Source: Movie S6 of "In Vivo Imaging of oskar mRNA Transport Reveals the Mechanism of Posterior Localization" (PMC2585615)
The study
The authors label oskar mRNA, or its binding protein Staufen, with fluorescent proteins in living Drosophila egg chambers. They film the particles with fast wide-field deconvolution microscopy and track them in wild-type, mutant and drug-treated oocytes.

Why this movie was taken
It tests the role of microtubules using colchicine, a microtubule-depolymerising drug, injected into the oocyte. Left: wild-type oocyte before injection. Right: the same oocyte 15 min after. Small bright particles are oskMS2 mRNA bound by MS2-GFP, as the label and caption text say (the caption heading says GFP-Stau). Posterior is to the right. For another movie, the authors identify large grey round structures as yolk vesicles. The opening view has a 20 µm scale bar. The last frame has four close-up panels, two above two, with coloured tracks on the lower pair; these are unlabelled, presumably before (left) and after (right). Playback is 20 frames per second; the real frame interval is not given.

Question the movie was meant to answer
Does colchicine change how oskar mRNA particles move in the oocyte, and if so, how?

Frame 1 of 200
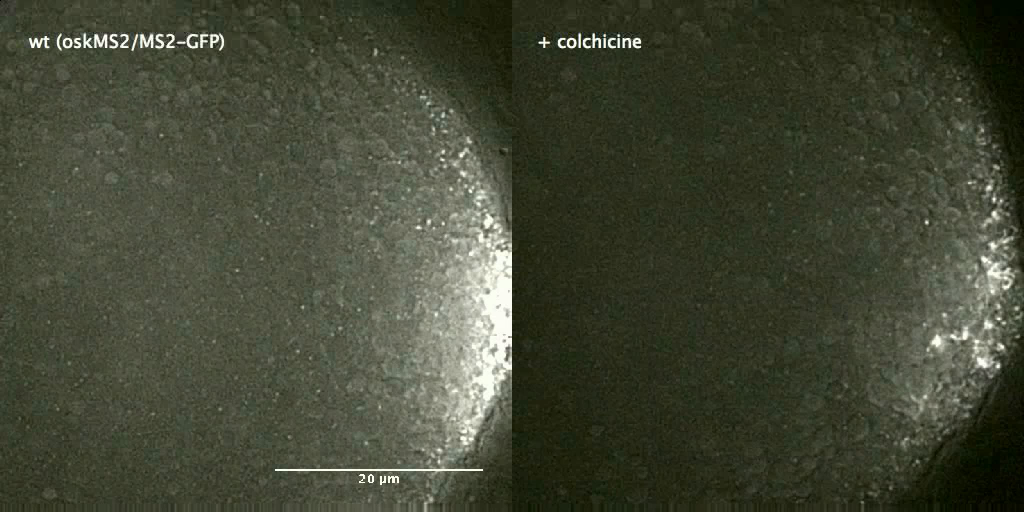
The oocyte is concentrating oskar mRNA at its posterior pole, where the Oskar protein made from it will assemble the pole plasm that specifies germ cells and the abdomen. Nurse cells make the mRNA and pass it to the oocyte. Other work shows that kinesin-1 then carries the particles along microtubules, while actin and Oskar protein help hold the arrivals at the cortex. MS2-GFP bound to the oskMS2 RNA makes each particle visible. Colchicine binds tubulin and blocks microtubule assembly, so it tests whether the particles' movement needs these tracks.

Before injection, much of the mRNA has already been delivered: a dense crescent lines the posterior cortex, and fine particles scattered through the cytoplasm between yolk vesicles are probably still unlocalised. Fifteen minutes after colchicine, the same oocyte still holds mRNA at the posterior, so that accumulation does not vanish within this time when the drug is present. The posterior signal is now patchier, with bright clumps lying slightly inside the cortex, and fewer particles stand out in the interior. Clumping may reflect disturbed anchoring or cytoplasmic organisation, but bleaching or a different focal plane could also account for the dimmer, sparser view. The microtubules are unlabelled, and one frame cannot show whether particles are moving.

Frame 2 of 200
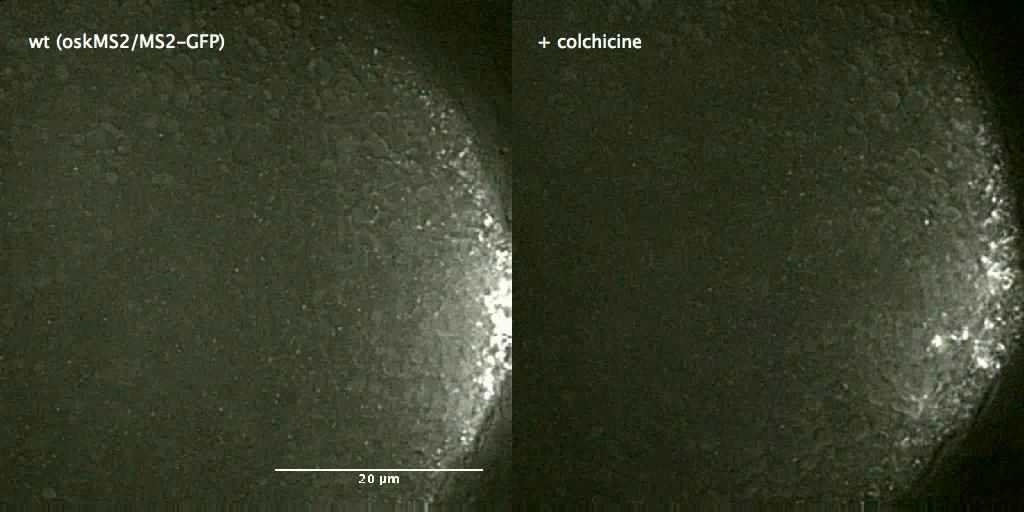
The posterior store of oskar mRNA holds its position over this single step, as expected for cargo anchored at the cortex. Before injection, the larger clumps along the crescent keep their places, and so does a small group of particles several micrometres inside the cortex, which are pausing or held for now. That fits other work in which only a minority of oskar particles are in directed transport at any moment. Many finer interior particles cannot be matched with confidence, so no microtubule-based run can be claimed yet. The colchicine-treated oocyte is almost unchanged.

The untreated oocyte dims across its whole cytoplasm at once, which is more likely bleaching or an exposure change than mRNA loss. With less glare, its crescent also resolves into separate clumps, so the patchiness I linked to colchicine was at least partly hidden by saturation before injection; only the clumps lying farther inside the cortex remain a possible drug effect.

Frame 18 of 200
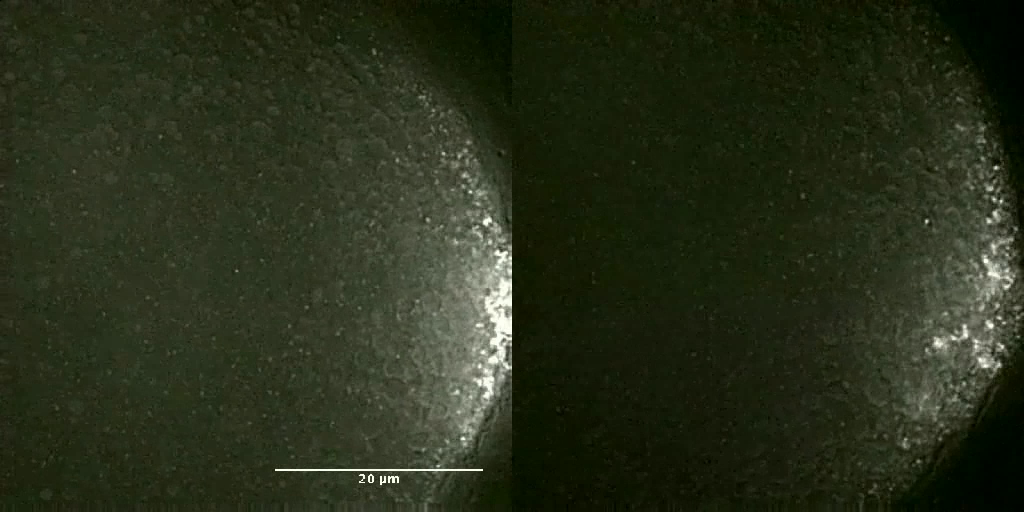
The untreated oocyte moves some oskar mRNA along directed paths while its posterior store stays in place. Roughly 10–15 µm inside the posterior cortex, two faint particles travel along nearly parallel lines toward the pole, the trailing one by about 2.4 µm, slowing slightly. Nearby, another runs about 1.6 µm away from the pole within a few frames and then stops. Neighbouring particles and yolk vesicles show little net displacement, so these are more likely motor-driven runs on microtubules of mixed orientation than bulk flow. Many other particles only pause or jiggle.

In the colchicine-treated oocyte, the cortical clumps and the cluster lying farther inside keep their arrangement, and a lone particle roughly 8 µm from the cortex shifts by less than 0.1 µm. Something probably restrains it: residual cytoskeleton, neighbouring yolk or crowded cytoplasm. One pausing particle cannot establish a drug effect, but no comparable run stands out there. As the background haze fades, probably through bleaching, fine particles become easier to see in the treated interior, so their sparseness in my first note should not be read as colchicine clearing mRNA from the cytoplasm.

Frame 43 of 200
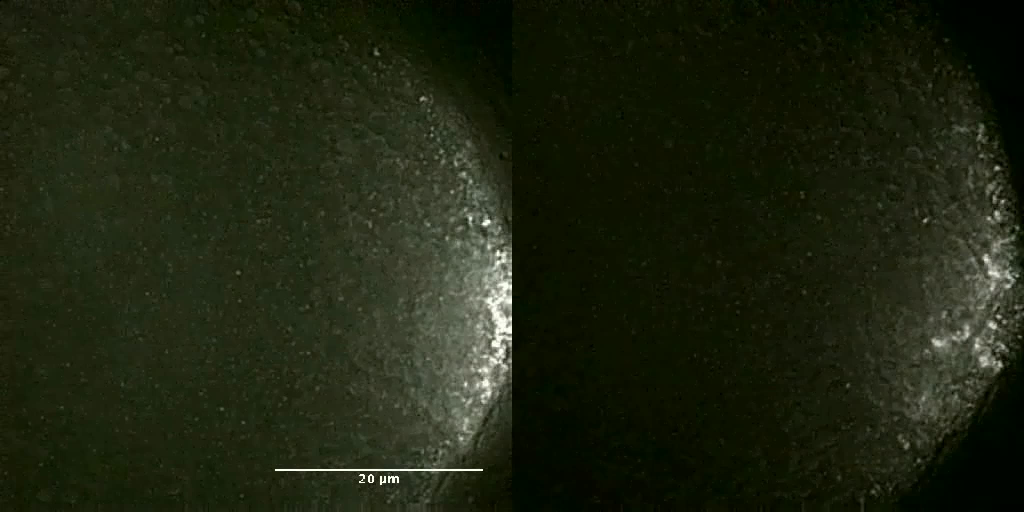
The untreated oocyte keeps moving individual oskar mRNA particles in bouts, while the posterior store holds in both conditions. Near the lateral part of the posterior cortex, one particle moves about 1 µm away from the pole and then pauses beside a bright, stationary neighbour. Deep in the interior, a particle that has been still for many frames suddenly travels about 1.4 µm toward the lateral side and stops again. Pause, run, pause is the behaviour expected of a cargo whose motors engage microtubules only intermittently. The bright neighbour was there from the start; it only stands out more as the surrounding haze fades, so it is not a new arrival.

After colchicine, the clumps along the cortex and the chain of clumps farther inside keep their spacing, so the retained store shows no visible dependence on intact microtubules over this stretch. The lone interior particle also stays put but fades; since it dims where it sits, along with its surroundings, bleaching or a focus shift explains this better than transport or mRNA breakdown. Because untreated particles also spend long periods stationary, immobility alone is not a colchicine effect; the informative difference is the absence of runs like these, and none stands out in the treated oocyte.

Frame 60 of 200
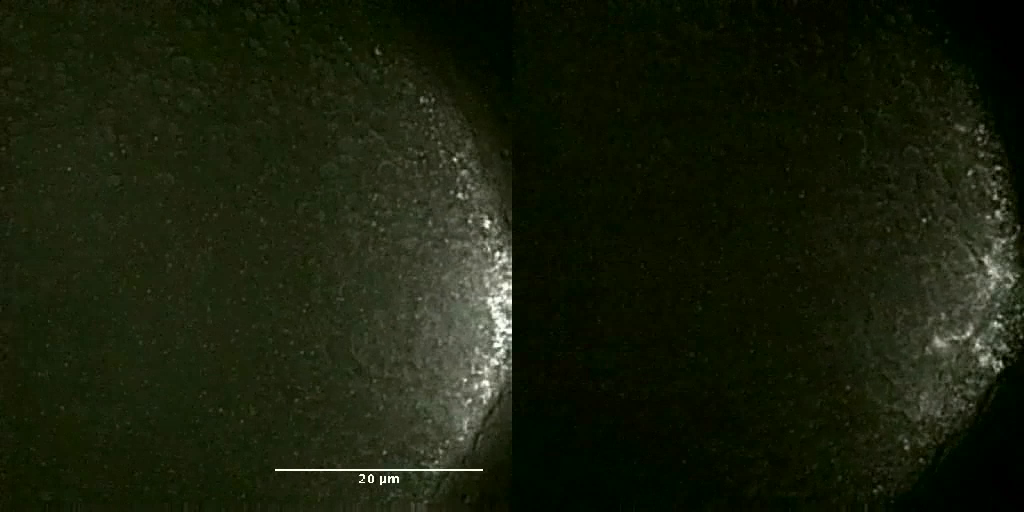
The untreated oocyte makes its clearest runs so far. In the lateral cytoplasm an oskar mRNA particle appears, perhaps coming into focus, and travels almost straight toward the lateral cortex for about 2.5 µm before it is lost against a yolk vesicle. At the same time, the particle that had paused beside the bright stationary one sets off again and covers about 2.6 µm away from the pole. Neither run carries its neighbours along, so motors on microtubules are likelier than flow. The crescent holds its position, so anchoring looks steady while free particles move.

The treated oocyte keeps its posterior mRNA, but the deposit lying inside the cortex changes shape without travelling. Its separate bright clumps soften into a thinner, curved band, while nearby signal at the cortex becomes more streaked. The curve may mean that mRNA is confined between yolk vesicles, which would also help explain why particles there stay put. Because yolk outlines nearby sharpen or change at the same time, a gradual focus shift or slight local movement of the cytoplasm is likelier than release from an anchor. The stronger moving particles there zigzag; one very faint particle may creep a little over a micrometre, but nothing matches the untreated runs. The treated view is now very dim, so the faintest runs could be missed.

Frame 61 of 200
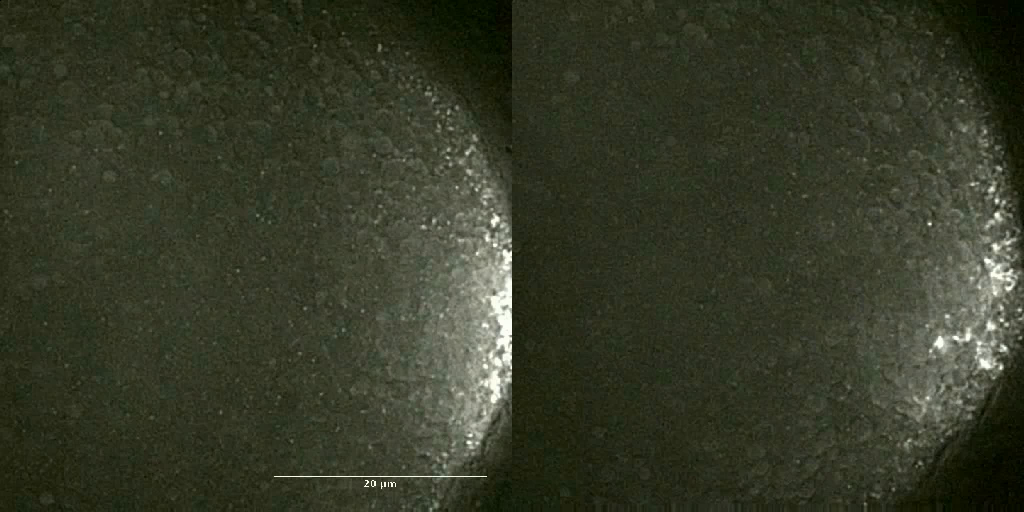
The oocyte has probably not changed biologically at this step: the recording appears to restart. In both conditions the MS2-GFP signal, cytoplasmic haze and yolk outlines return together to about their opening appearance. Before injection, the lateral particle that had just run away from the pole is back beside its bright stationary neighbour. Sudden delivery of oskar mRNA or microtubule recovery could not plausibly reset both oocyte views at once.

The jump sets the end of the run beside its start. After colchicine, the cortical clumps, the inner deposit and the lone particle keep nearly the same places. The particle is displaced by roughly half a micrometre, but more than half of that is a shift of the whole view. This supports net retention of these larger mRNA deposits despite the drug, with the fading between start and end mostly bleaching. Start and end positions cannot exclude brief excursions, and they say little about the fine particles whose runs are the real test.

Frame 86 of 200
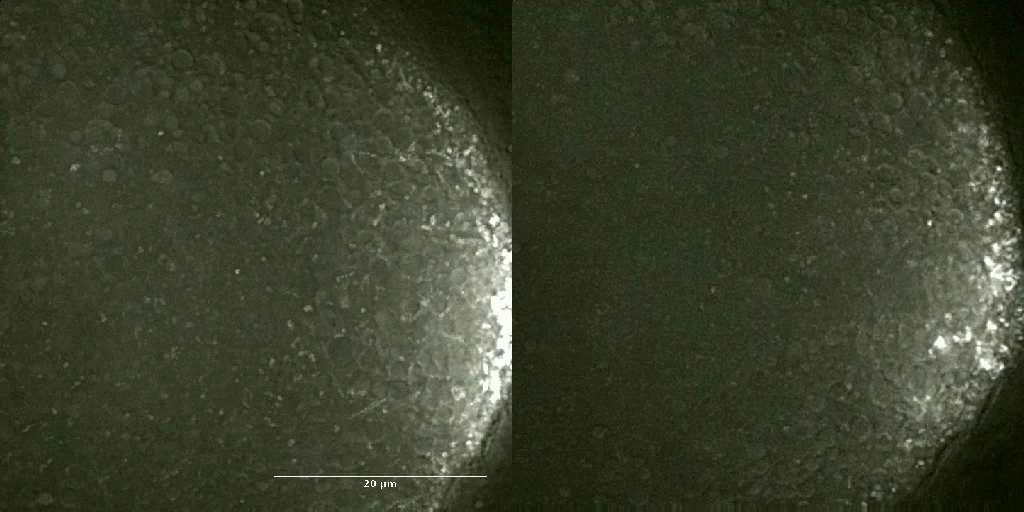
The untreated oocyte's directed runs of oskar mRNA now stand out as short, straight or gently curved trails. The trails lengthen and multiply but never fade behind the particle, so the replay is probably a running brightest-value projection that adds up positions over time. The clearest are about 3–4 µm long, lie in the cytoplasm near the posterior and point in varied directions, some bending beside yolk vesicles. The order in which they grow gives direction: one in the deeper cytoplasm extends toward the pole, as the pair of particles followed there earlier did, while another beside the bright lateral particle starts at its posterior end and has reached over 2 µm, leading away. That suits motors carrying mRNA along a loosely ordered microtubule network. Other interior particles leave only dots or short smears, so they mostly paused or jiggled.

After colchicine, the interior shows almost no comparable trails and the lone particle stays a compact dot. The cortical signal thickens, more like local jitter or drift than long runs. This agrees with the lack of clear treated runs in the first pass and suggests that directed movement depends on microtubules, though dimmer signal in the treated oocyte could hide faint trails.

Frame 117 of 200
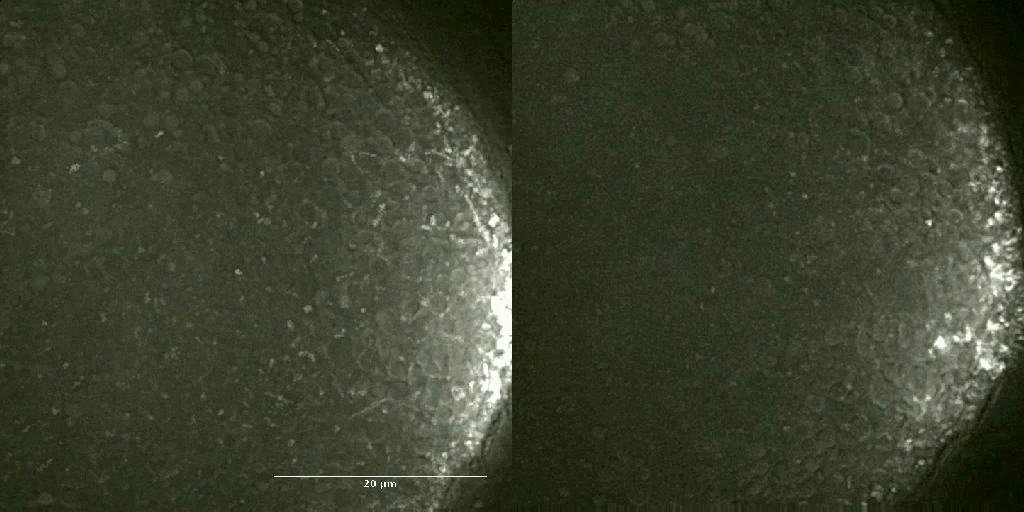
An oskar mRNA particle in the untreated oocyte completes the longest clear run so far, close to the lateral part of the posterior cortex. Its trail is already over 2 µm long when this interval opens. It stops growing for a while, then lengthens again to roughly 5 µm, almost straight. The posterior end formed first, so the particle travels away from the pole, in two bouts separated by a pause. Neighbouring dots and yolk vesicles do not shift with it, so a motor that pauses and re-engages on a microtubule is likelier than cytoplasmic flow. Other work describes a loosely ordered network with only slightly more plus ends pointing to the posterior (PMC7112953), so runs away from the pole are expected.

After colchicine, no comparable trail forms: the lone particle stays compact and the cortical deposits barely change. That supports a need for microtubules in directed runs, but this late part of the record is a weak test. A fading particle seldom outshines the brighter early positions already stored; even the untreated particle that ran straight toward the lateral cortex in the first pass leaves only a few dots here, and the treated signal fades more.

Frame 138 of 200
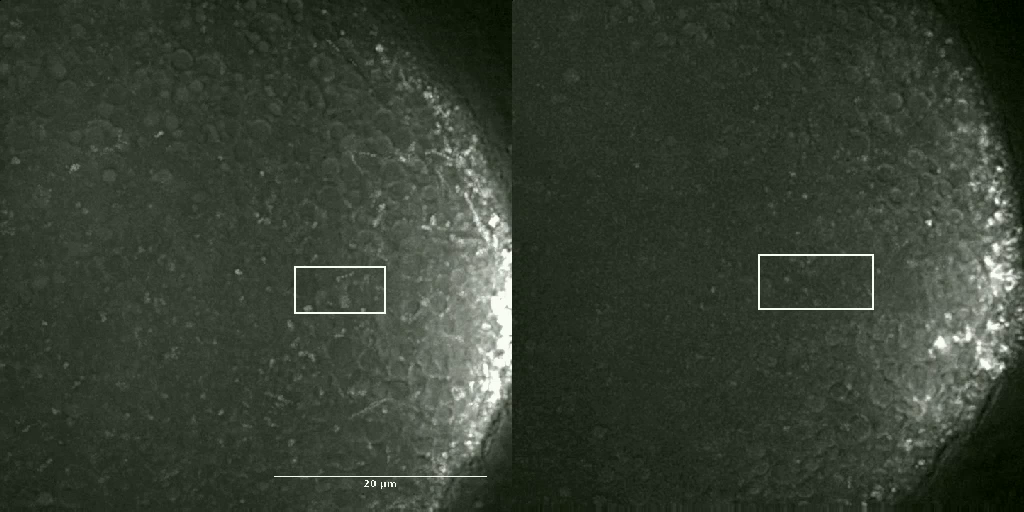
The oocyte shows no new mRNA movement here: the finished trail record is held still in both conditions, so this stillness says nothing about particle behaviour. The boxes added to it pick out interior cytoplasm roughly 10–25 µm from the posterior cortex, away from the anchored store, where unlocalised oskar mRNA would still depend on transport.

Before injection, the boxed cytoplasm contains a short trail as well as dots, suggesting that at least one particle moved there. After colchicine, the boxed region holds a few faint but compact dots, and similar dots are scattered through the nearby interior. Those that are mRNA particles therefore remained detectable without leaving long trails, which somewhat weakens my concern that dim signal alone hides the runs. The likeliest reading is still that the particles have lost their microtubule tracks, though very faint or brief runs could be missed. These two chosen regions illustrate the contrast rather than measure it.

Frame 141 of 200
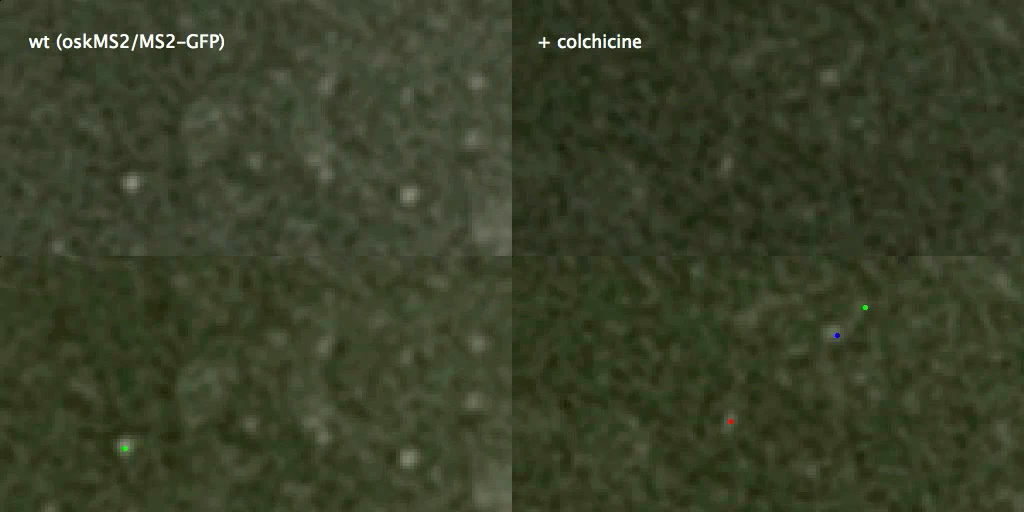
The oocyte still holds individual oskar mRNA particles in its interior after colchicine, and the movie now turns from the trail record to close-ups of the boxed cytoplasm. The labels confirm the untreated view is paired with the drugged one. Before injection, several compact MS2-GFP particles sit in the cytoplasm near what is probably a yolk vesicle. After colchicine, fewer and fainter ones stand out.

One untreated particle and three treated ones are marked for tracking. Two of the treated marks sit on visible spots, so at least some particles remain detectable without microtubule tracks, easing my worry that dim signal alone hides the runs. The third has little visible signal beneath it, so its track will deserve less weight.

The tracks are only starting points, so no movement can be claimed. If the boxes map directly onto these panels, the untreated view is magnified about 1.3 times more, which would exaggerate its displacements.

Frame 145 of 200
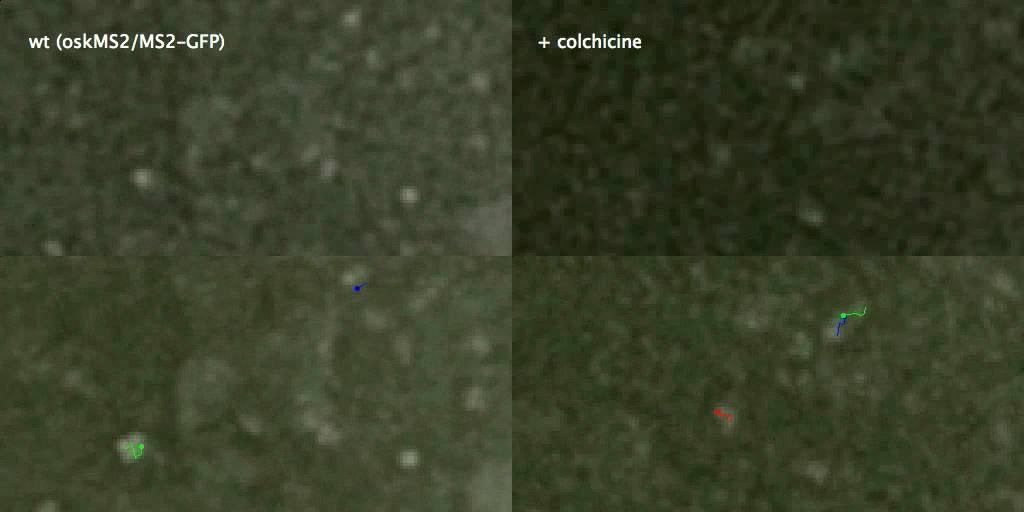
The oocyte's interior oskar mRNA particles are moving in both conditions, so colchicine has not frozen them. The untreated particle wanders sideways while shifting slightly toward the posterior, by about its own image width. A bright neighbour stays put, which argues against cytoplasmic flow, but so slow and bent a path is no clear motor-driven run. A second untreated particle near the panel edge becomes trackable partway through and makes one short step away from the pole; it may have just come into focus.

After colchicine, the three tracks point in different directions, and the best-supported one bends and covers only a short distance. That suits constrained diffusion or residual cytoskeletal activity. The longest treated track goes away from the pole but began with little visible signal, and it converges on another track, so it may be mislinked. My earlier lack of trails therefore should not be read as immobility; over these few steps, tracked displacement does not yet separate the conditions.

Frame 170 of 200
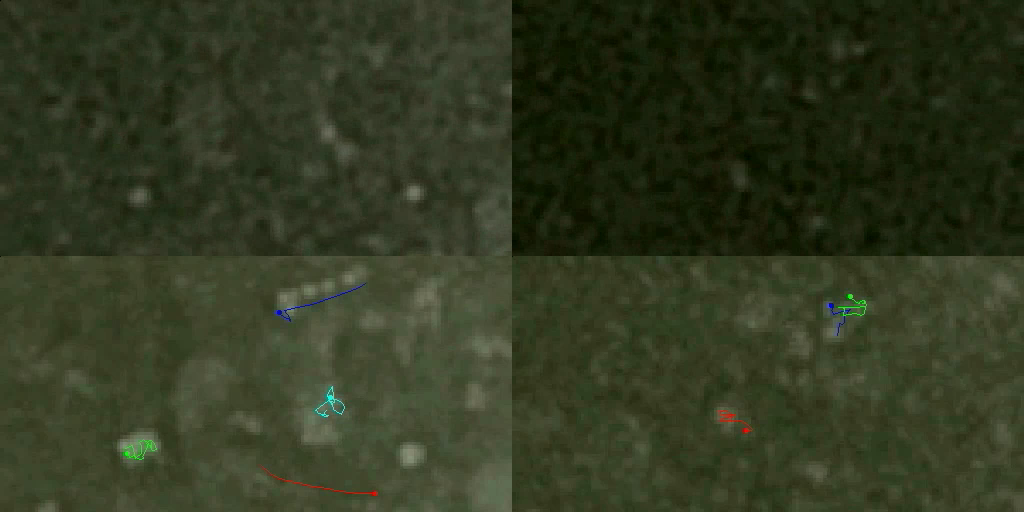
In the untreated oocyte, two oskar mRNA particles make fast, directed runs in opposite directions, as expected for motors on a microtubule network of mixed orientation. The particle whose first short step I noted sweeps about 1.6 µm away from the pole, leaving a row of separate MS2-GFP spots, then stops and jitters near its endpoint. As it stops, another track begins and curves smoothly toward the posterior over about 2 µm; no trail builds up under it, but a faint spot in the paired unmarked view moves along with it, so the run is probably real. Nearby particles stay put or wander locally, so flow cannot explain both runs; most particles seem to be between transport events.

After colchicine, all three tracks double back within areas less than about 1 µm across. The lower one drifts only slightly toward the posterior, and the neighbouring pair overlap enough to risk linking errors. These sizes allow for the untreated panel's extra magnification and assume that both oocyte views share one scale, so the treated tracks fall short of both runs. Tracking now separates the conditions: without intact microtubules, the remaining motion looks like constrained diffusion or residual activity. Three faint, fading particles remain a small sample.

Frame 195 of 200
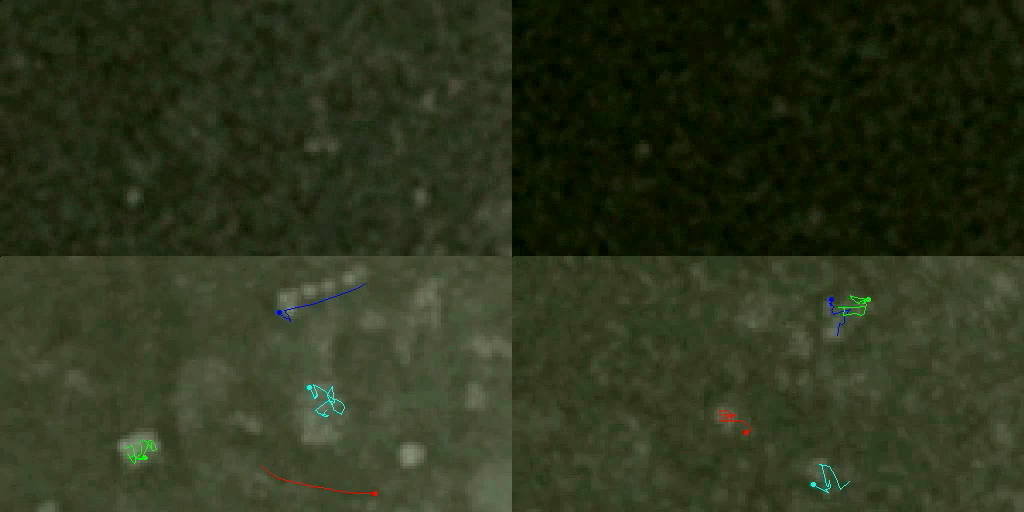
Oocyte mRNA particles in both conditions now mostly jitter in place, and no new directed run starts. In the untreated oocyte, the two runs are over and the other tracked particles wander locally. The looping central track lies on a close pair of MS2-GFP spots that separate, merge and change orientation, so part of the wandering I described there may be switching between neighbours.

After colchicine, a fourth particle becomes trackable, with an intermittently visible spot supporting it. It zigzags and ends only slightly farther from the pole, well short of the untreated runs even allowing for magnification. The earlier treated particles stay within small areas. This fits constrained diffusion, perhaps with residual cytoskeletal forces.

Together with the trail record, this suggests that colchicine removes long, fast runs, not all motion, while posterior mRNA remains. Because untreated particles also run only occasionally, four faint treated tracks are weak evidence alone, and no solvent-injection control is shown to separate drug from injection effects.

